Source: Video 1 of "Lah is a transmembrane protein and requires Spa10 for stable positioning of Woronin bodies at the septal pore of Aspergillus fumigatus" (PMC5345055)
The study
The authors work with the pathogenic mold Aspergillus fumigatus. Its hyphae are divided by cross-walls (septa) with a central pore. Woronin bodies are organelles that plug the pore after injury; the giant protein Lah tethers them there. Earlier work showed that the C-terminal part of Lah goes to the septal pore. The authors study how this part of Lah is positioned, using GFP fusions and live confocal imaging.

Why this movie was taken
It follows GFP-LahC288 (green), the C-terminal 288 amino acids of Lah fused to GFP, in a Δrho4 deletion mutant, which was already known to have a severe defect in septum formation. There is a single green fluorescence panel. Each frame is a projection of a confocal stack covering the whole hypha, taken every 3 min; the whole movie represents 108 min. The paper's methods give imaging at 37 °C with a 63× oil objective. No clock or scale bar is visible in the frames seen.

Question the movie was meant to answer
Where is GFP-LahC288 found in hyphae of this mutant, and how does its distribution behave over time?

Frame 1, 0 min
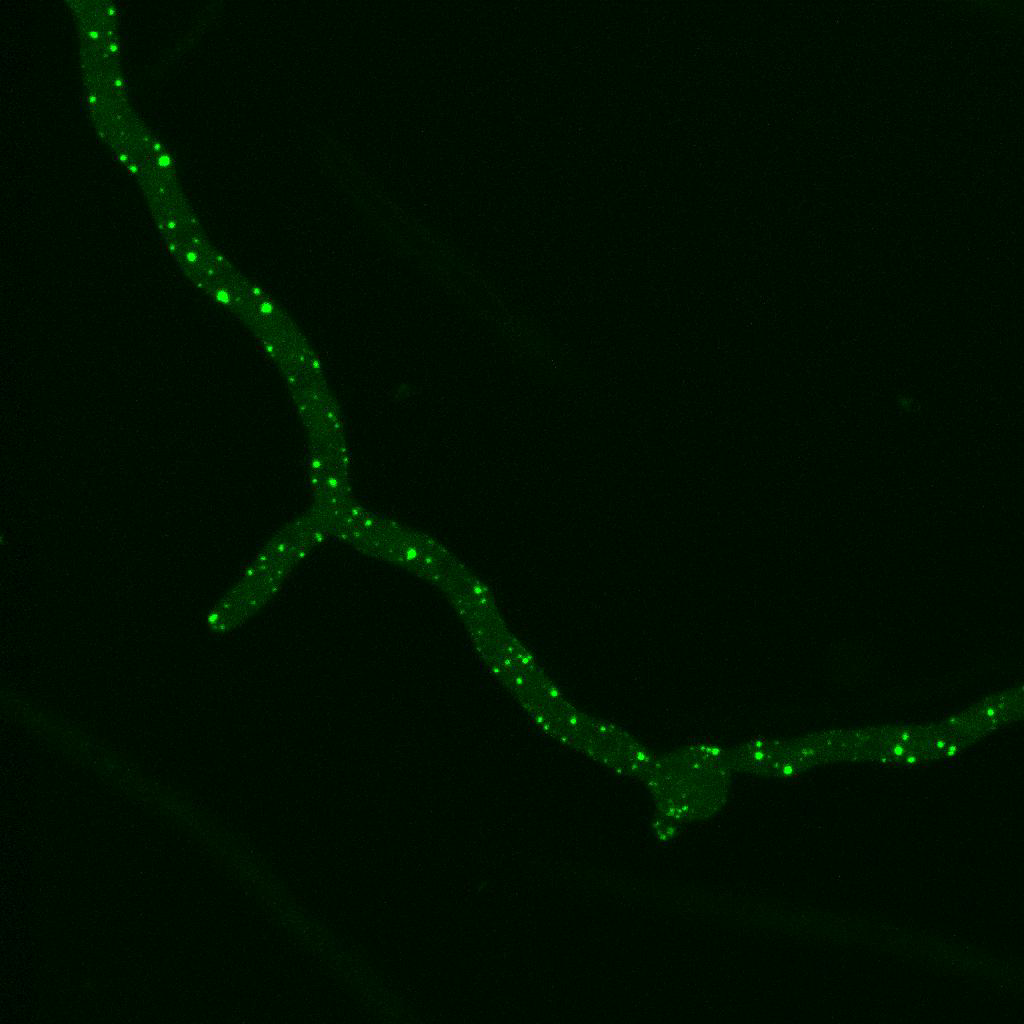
This is a young Aspergillus fumigatus germling: the swollen spore body has sent out two long hyphae, one carrying a side branch, and a short outgrowth from the spore is probably another germ tube starting. Hyphae grow at their tips, and septa normally divide the tube behind them while a central pore keeps the cytoplasm continuous. Lah tethers Woronin bodies at that pore, ready to plug it after injury, and its C-terminal part carries the information for reaching the pore. Rho4 is a small GTPase which, in related fungi, helps assemble the contractile actin ring that guides septum building. Removing it therefore asks where LahC288 goes when its usual destination is largely missing.

At the start, GFP-LahC288 sits in many separate puncta of very different sizes, scattered through both hyphae, the branch and the young outgrowth, over a weak diffuse cytosolic pool. Many lie along the hyphal edges, suggesting a cortical position, although the projection cannot settle depth. No regularly spaced spots or bands crossing the hypha mark septa. The protein thus still gathers into assemblies without evident septa; the larger ones could be aggregates, or smaller puncta that have merged. Whether they move, fuse or settle needs later frames.

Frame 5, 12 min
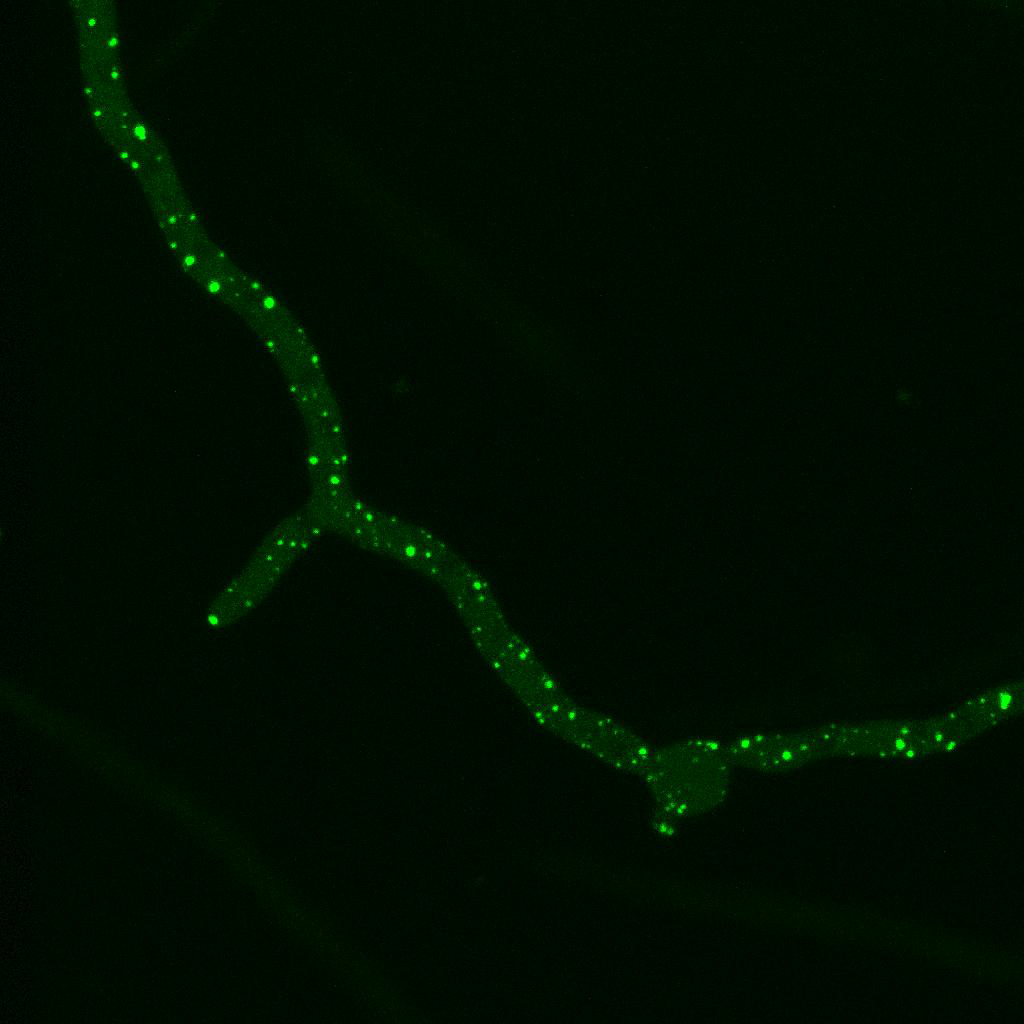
The LahC288 assemblies behave mostly as confined bodies that sometimes make larger moves. Many large puncta in the long hypha keep their places and order, shifting only slightly, so cytoplasmic flow is not sweeping them along together. One large punctum moved along the hypha away from the spore within the first 3 minutes, then stayed near its new place. A bright, lobed assembly entered the imaged part of the other hypha around 6 minutes, heading toward the spore. Movement therefore goes both ways. Holding at the cortex with occasional release or transport would explain this, though crowding could also confine large bodies, and 3-minute sampling hides the route.

The lobed shape suggests assemblies touching or clustering, but fusion is not resolved. Smaller puncta rearrange in the side branch while a bright one stays at its tip. Neither the branch nor the short outgrowth visibly lengthens, so that tip spot does not report active growth here. No septum-like band appears.

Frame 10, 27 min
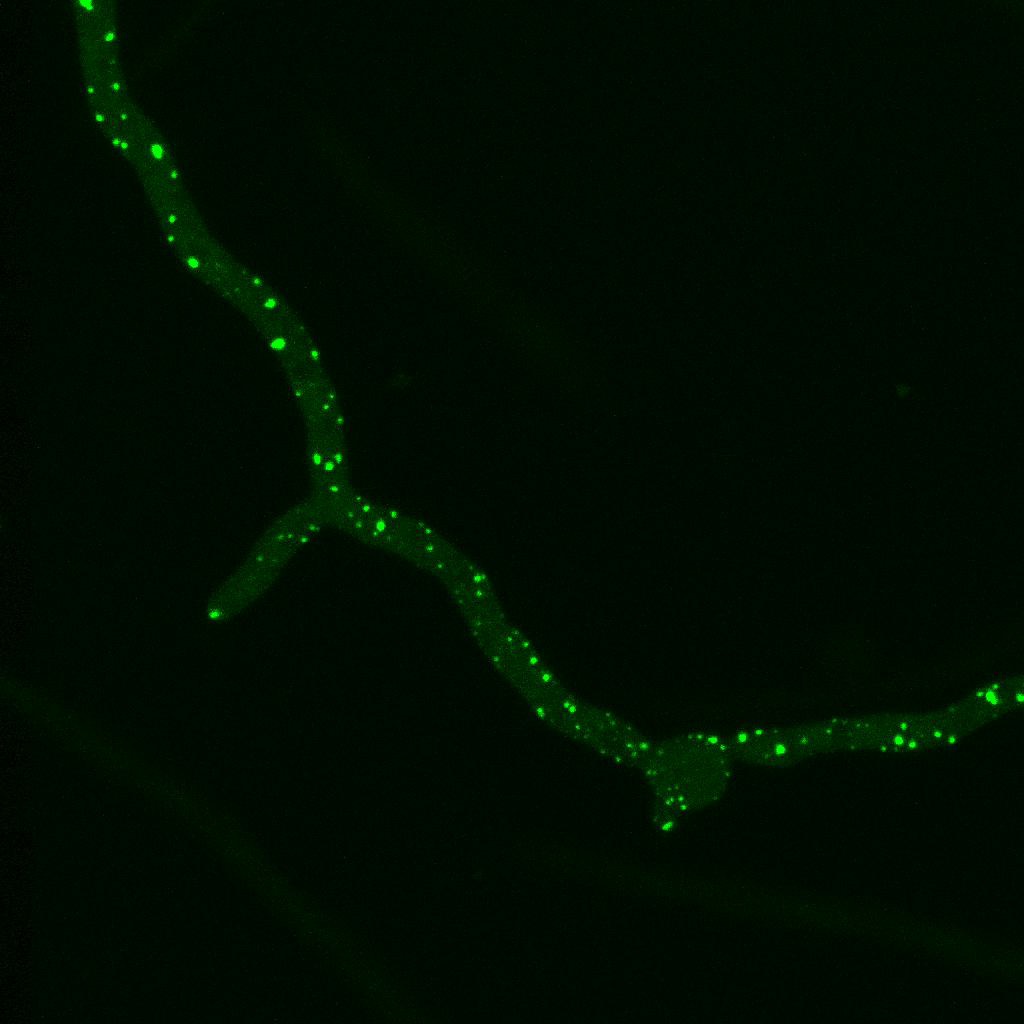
The LahC288 assemblies keep alternating between holding position and moving abruptly, and some now appear to join. In the long hypha beyond the branch point, a large punctum looks double at 15 min and single by 18 min, possibly one body caught twice as it moved during the stack. It has shifted toward the spore by 24 min. By 27 min it has apparently travelled about two hyphal widths, passed a smaller neighbour that stayed in place unchanged, and absorbed a small punctum: the new body carries about the signal of the two combined. Sticky assemblies that fuse or cluster would do this.

Movement also reverses. Farther out, the punctum that moved away from the spore at the start steps back by 24 min, close to where it began. On the spore side of the branch point, another large punctum hops away from the spore between 15 and 18 min. Nearby puncta stay put in each case, so local release or transport fits better than bulk flow. In Aspergillus nidulans, Woronin bodies make occasional two-way runs on moving early endosomes [PMC9882315], a possible precedent, though nothing here identifies a carrier.

Puncta in the short outgrowth have gathered into one tip assembly. In the side branch, a small punctum nears the tip spot and joins it by 24 min, while fewer puncta remain behind. Three puncta beside the branch point lie closer together across the hypha but remain discrete, which does not demonstrate a septum.

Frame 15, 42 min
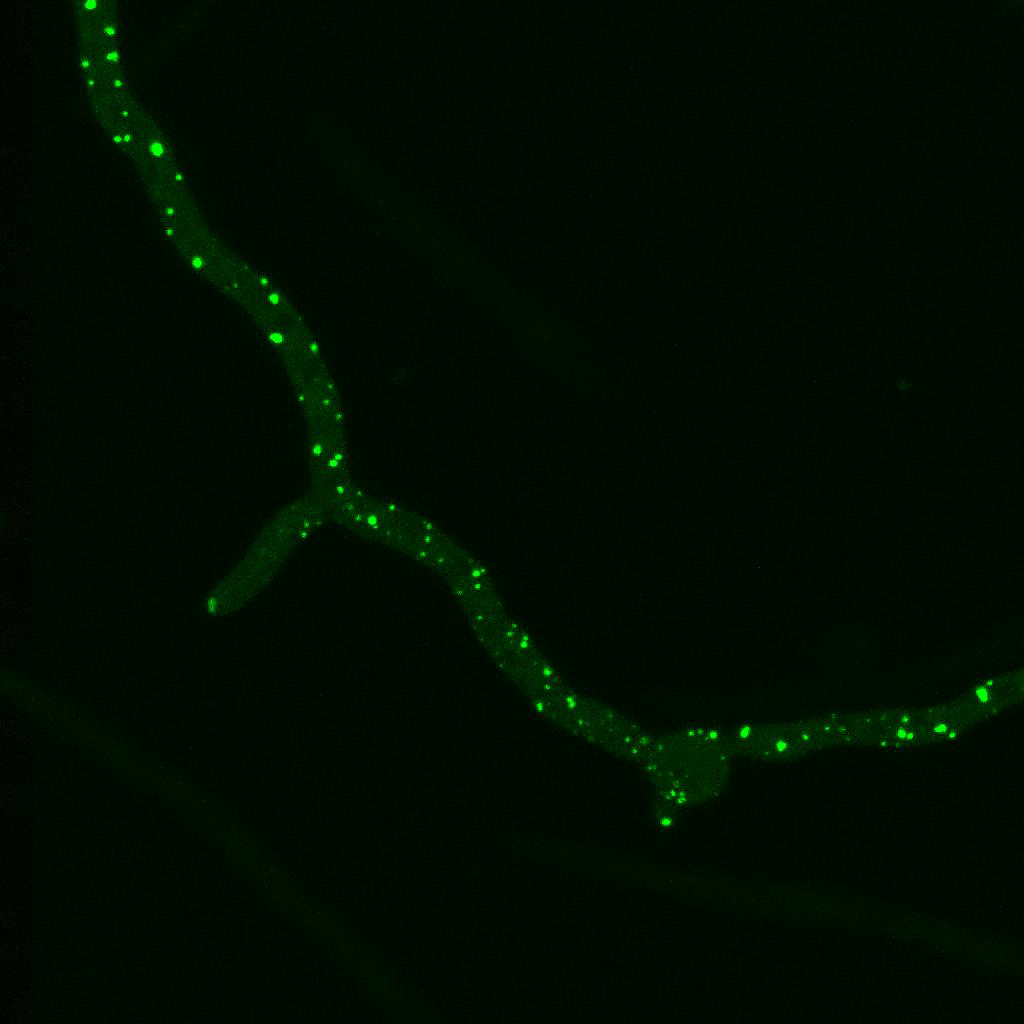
The LahC288 assemblies keep consolidating while most large ones hold their places. In the hypha beyond the spore, the cluster around the lobed assembly tightens into one large body by about 33 min. In the same interval a large punctum just outside it disappears and a body nearer the spore gains about that much signal and becomes double. The outer punctum therefore probably slipped past the lobed assembly, about two hyphal widths, and joined the inner one. Beside the branch point, two of the three closely spaced puncta now touch while the third stays opposite them. A clear gap remains, so this looks like chance clustering rather than a septum. In the short outgrowth, the tip assembly rounds up, as merging material might, although rotation could look similar.

The side branch behaves differently. Its last mid-length puncta dim to a faint haze at their positions by about 36 min, while those at its base stay bright, so these last puncta fade rather than move away or merge. The tip spot also dims and spreads along the apex without visible elongation. Loss of protein to the cytosol would explain both, as would a shift out of the imaged depth.

Far along the long hypha, a new large body is present by 39 min without any nearby one losing signal, so it probably arrived from the part of the hypha outside the field. After 39 min one punctum hops away from the spore, past a smaller one at the same edge that stays put, again favouring local movement over bulk flow.

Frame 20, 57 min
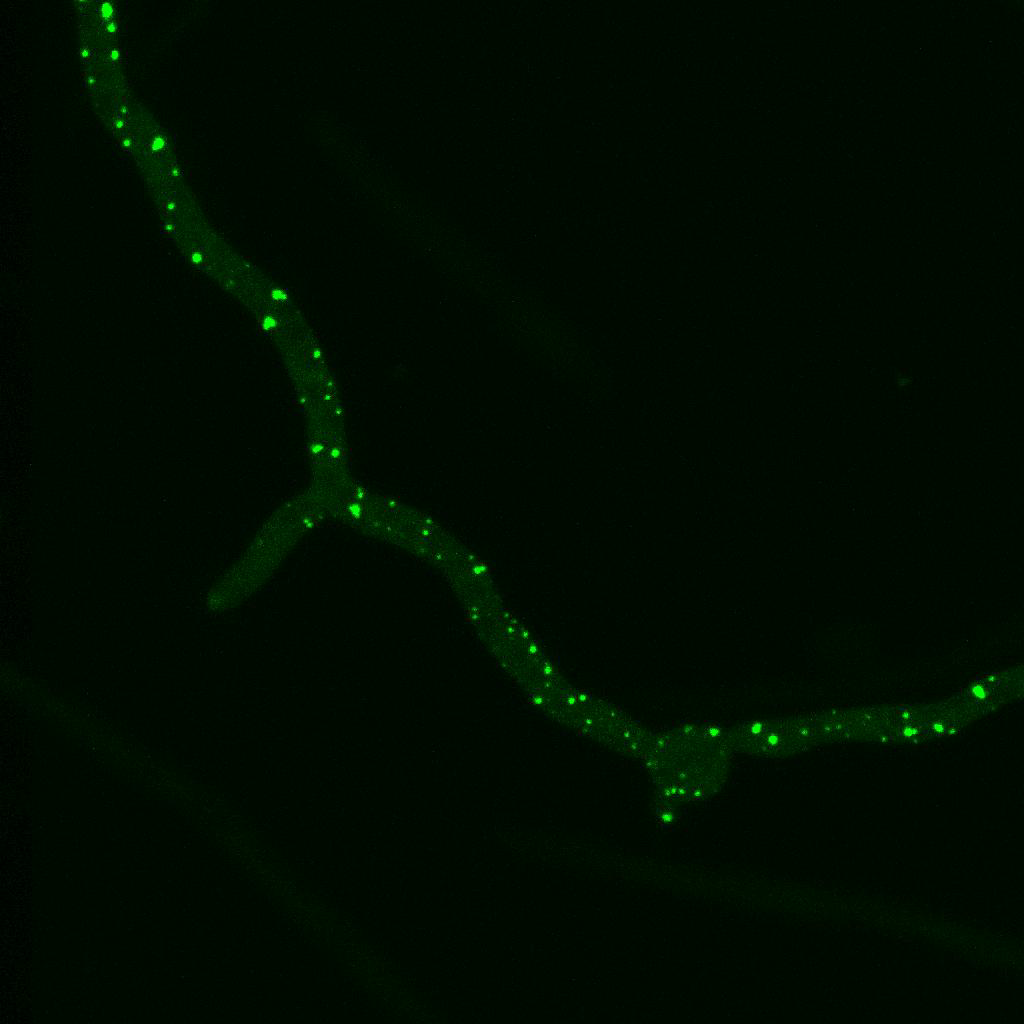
The LahC288 assemblies continue to coarsen by local contacts, but contact does not always mean fusion. On the spore side, a large punctum creeps toward the branch point and grows more lobed as small puncta around it disappear, probably by joining it. Farther out, another large body takes on a lobed shape by 51 min as its small neighbour vanishes. Beside the branch point, the touching pair looks like a single body at 57 min, yet that body is smaller and about a third dimmer than the pair was, so one member probably lies behind the other in the projection. Their opposite partner stays separate across a gap, so there is still no septal band. At the base of the side branch, two puncta come to touch by 51 min but keep a two-part outline.

Movement stays local and two-way. A punctum at the branch point hops back toward the spore by 54 min, and in the hypha beyond the spore two large puncta approach each other in separate steps, which shared flow cannot explain.

The side-branch tip loses its assembly. Its LahC288 spot doubles in brightness for a single frame at 45 min, then is nearly gone by 57 min, with no elongation and no bright punctum leaving. The one-frame recovery may only be the spot lying better within a confocal slice. Dispersal into the cytosol could explain the lasting loss, but so could small unseen carriers or the branch tip leaving the imaged depth.

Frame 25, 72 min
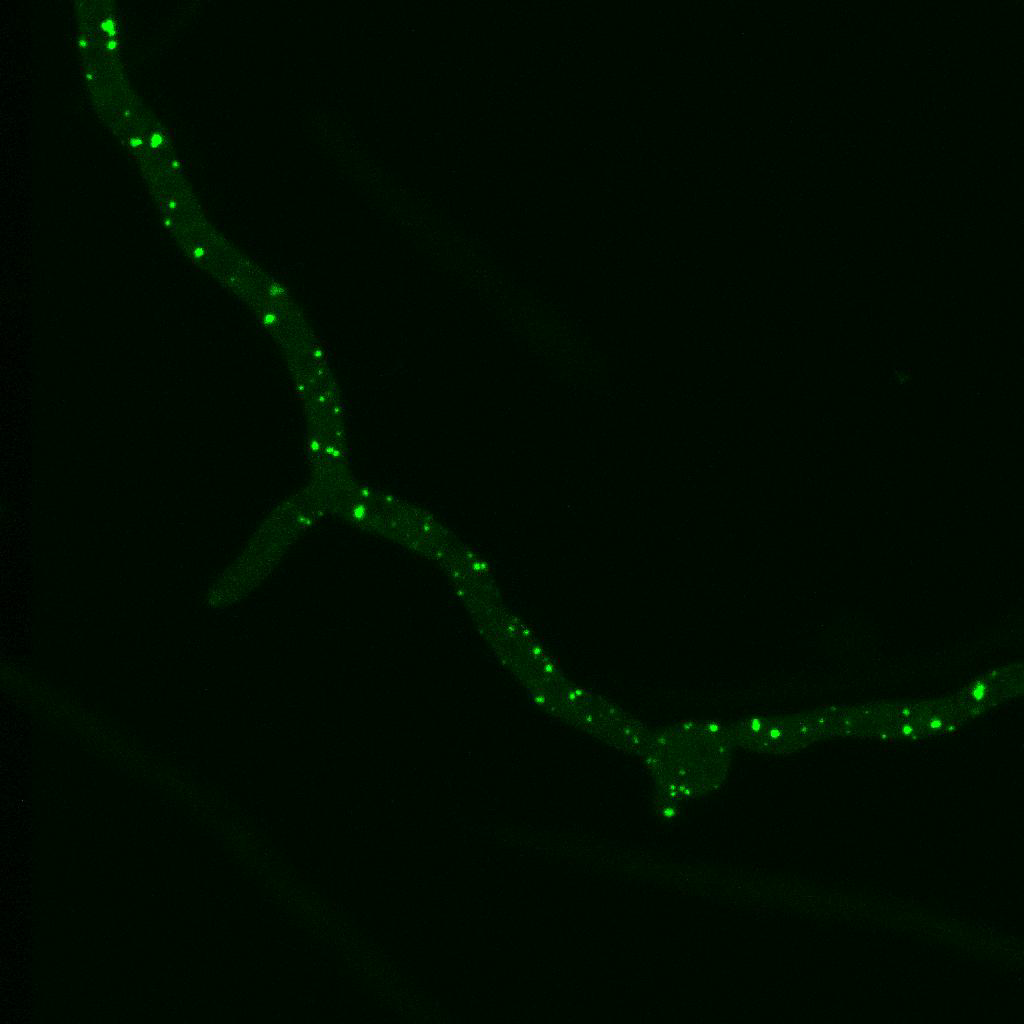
LahC288 assemblies now both gather and come apart, so coarsening is not a one-way process. Beside the branch point, the pair that had looked single shows as two bodies again from 60 min, with nearly the signal it had before. Its members had therefore only overlapped; they touch and rotate without fusing, while the partner across the hypha stays single and steady.

Beyond the branch point, one of two neighbouring large bodies fades from about 66 min and is dim and ragged by 72 min, while the other stays bright. General bleaching, which also weakens the diffuse pool, should affect both. This body may be shedding protein into the cytosol, perhaps as the side-branch tip spot did, although its blurred outline would also fit a shift out of the imaged depth.

Farther out, two small puncta on one edge draw together by 69 min. By 72 min a lobed body sits at about that level, nearer the large one across the hypha, consistent with their joining and shifting together. At the far end, a very large assembly that had come into view moves toward the spore and touches its neighbours by 66 to 69 min, then regroups, so assemblies also arrive from the hypha outside the field.

The lobed assembly near the branch point becomes more compact, as expected of merging material. The two large puncta beyond the spore remain separate, so proximity alone does not ensure fusion. No septal band appears.

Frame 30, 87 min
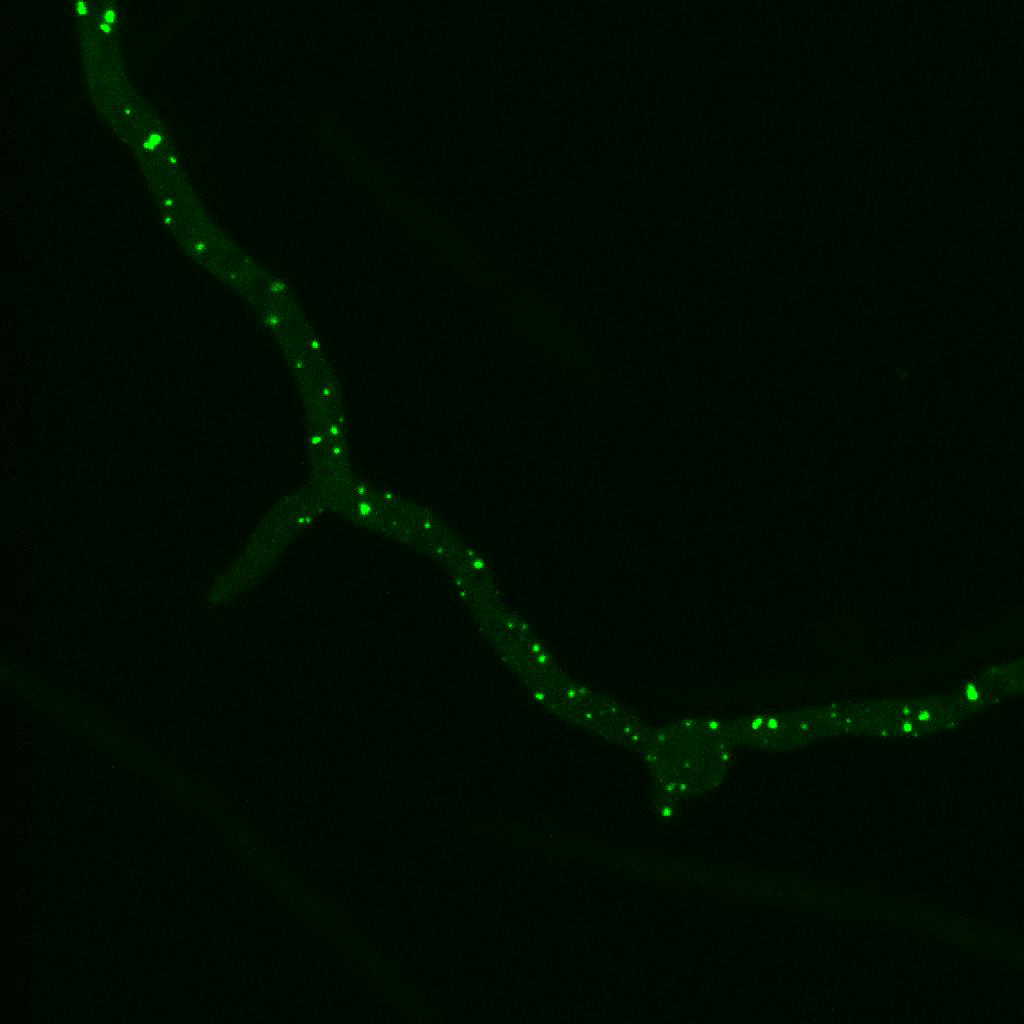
LahC288 assemblies are again both joining and dimming, and the dimming is spreading. Beyond the branch point, the neighbour that had stayed bright fades, mostly between 81 and 87 min, and the next large body farther out also dims at the end. Near the spore, one of two adjacent puncta fades at 87 min while its neighbour stays bright. Dim remnants stay in place and nearby small puncta remain bright, so uniform bleaching or departure does not explain this. Loss of protein to the cytosol and a local shift in depth both remain possible.

Farther out, the lobed body closes on its large neighbour and touches it by 87 min, while on the spore side a doublet becomes single by 78 min. Beside the branch point, however, the long-touching pair finally parts: one member moves outward from 75 to 78 min while the other stays near its place, and together they still carry the pair's signal. They were thus distinct bodies throughout, and their spreading along the hypha further argues against a septum there. Beyond the spore, two large puncta lie closely side by side yet remain distinct, so contact or fusion still seems selective or slow.

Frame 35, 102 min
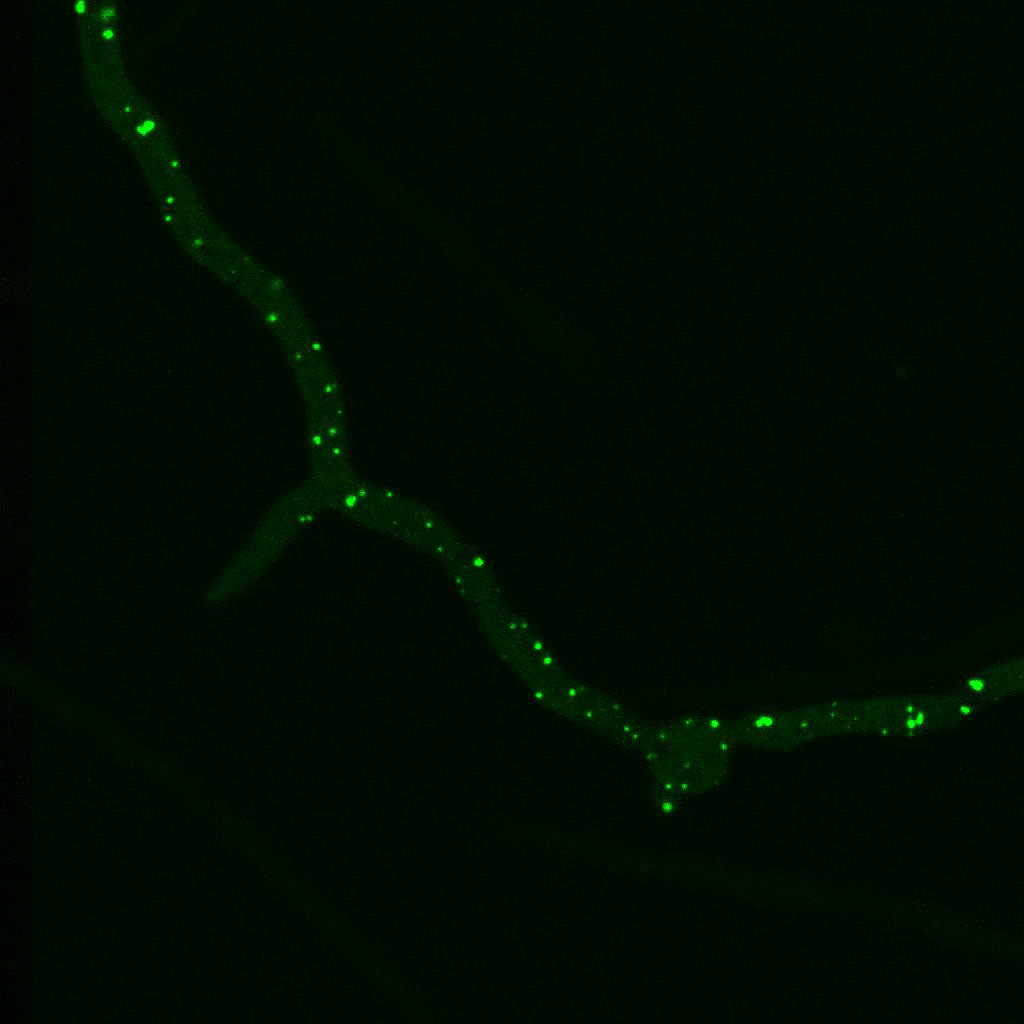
The LahC288 assemblies keep exchanging partners without settling at a fixed site. Just beyond the spore, the two large puncta that had lain side by side join into one elongated body by 93 min, so their contact was slow to progress, though full fusion is unresolved. Farther along that hypha, three neighbours draw together by 102 min. A bright punctum appears beside the large outer assembly by 99 min; that assembly loses no signal, so the newcomer probably arrived from elsewhere or brightened in place rather than splitting off. In the long hypha, the newly touching pair moves outward as a unit between 90 and 96 min. The large body on the spore side of the branch point also creeps outward, toward the branch point, but bodies between them hold their places, so this is still local movement rather than flow.

Dimming is not simply dispersal: two of the faded bodies brighten again around 90 to 96 min, then weaken. Reversible exchange with the cytosol could do this, but so could depth shifts between confocal slices. The ragged neighbour keeps fading. At the far end of the long hypha, another large assembly blurs and dims from 93 min while the body touching it stays bright and separates from it. No septal band appears.

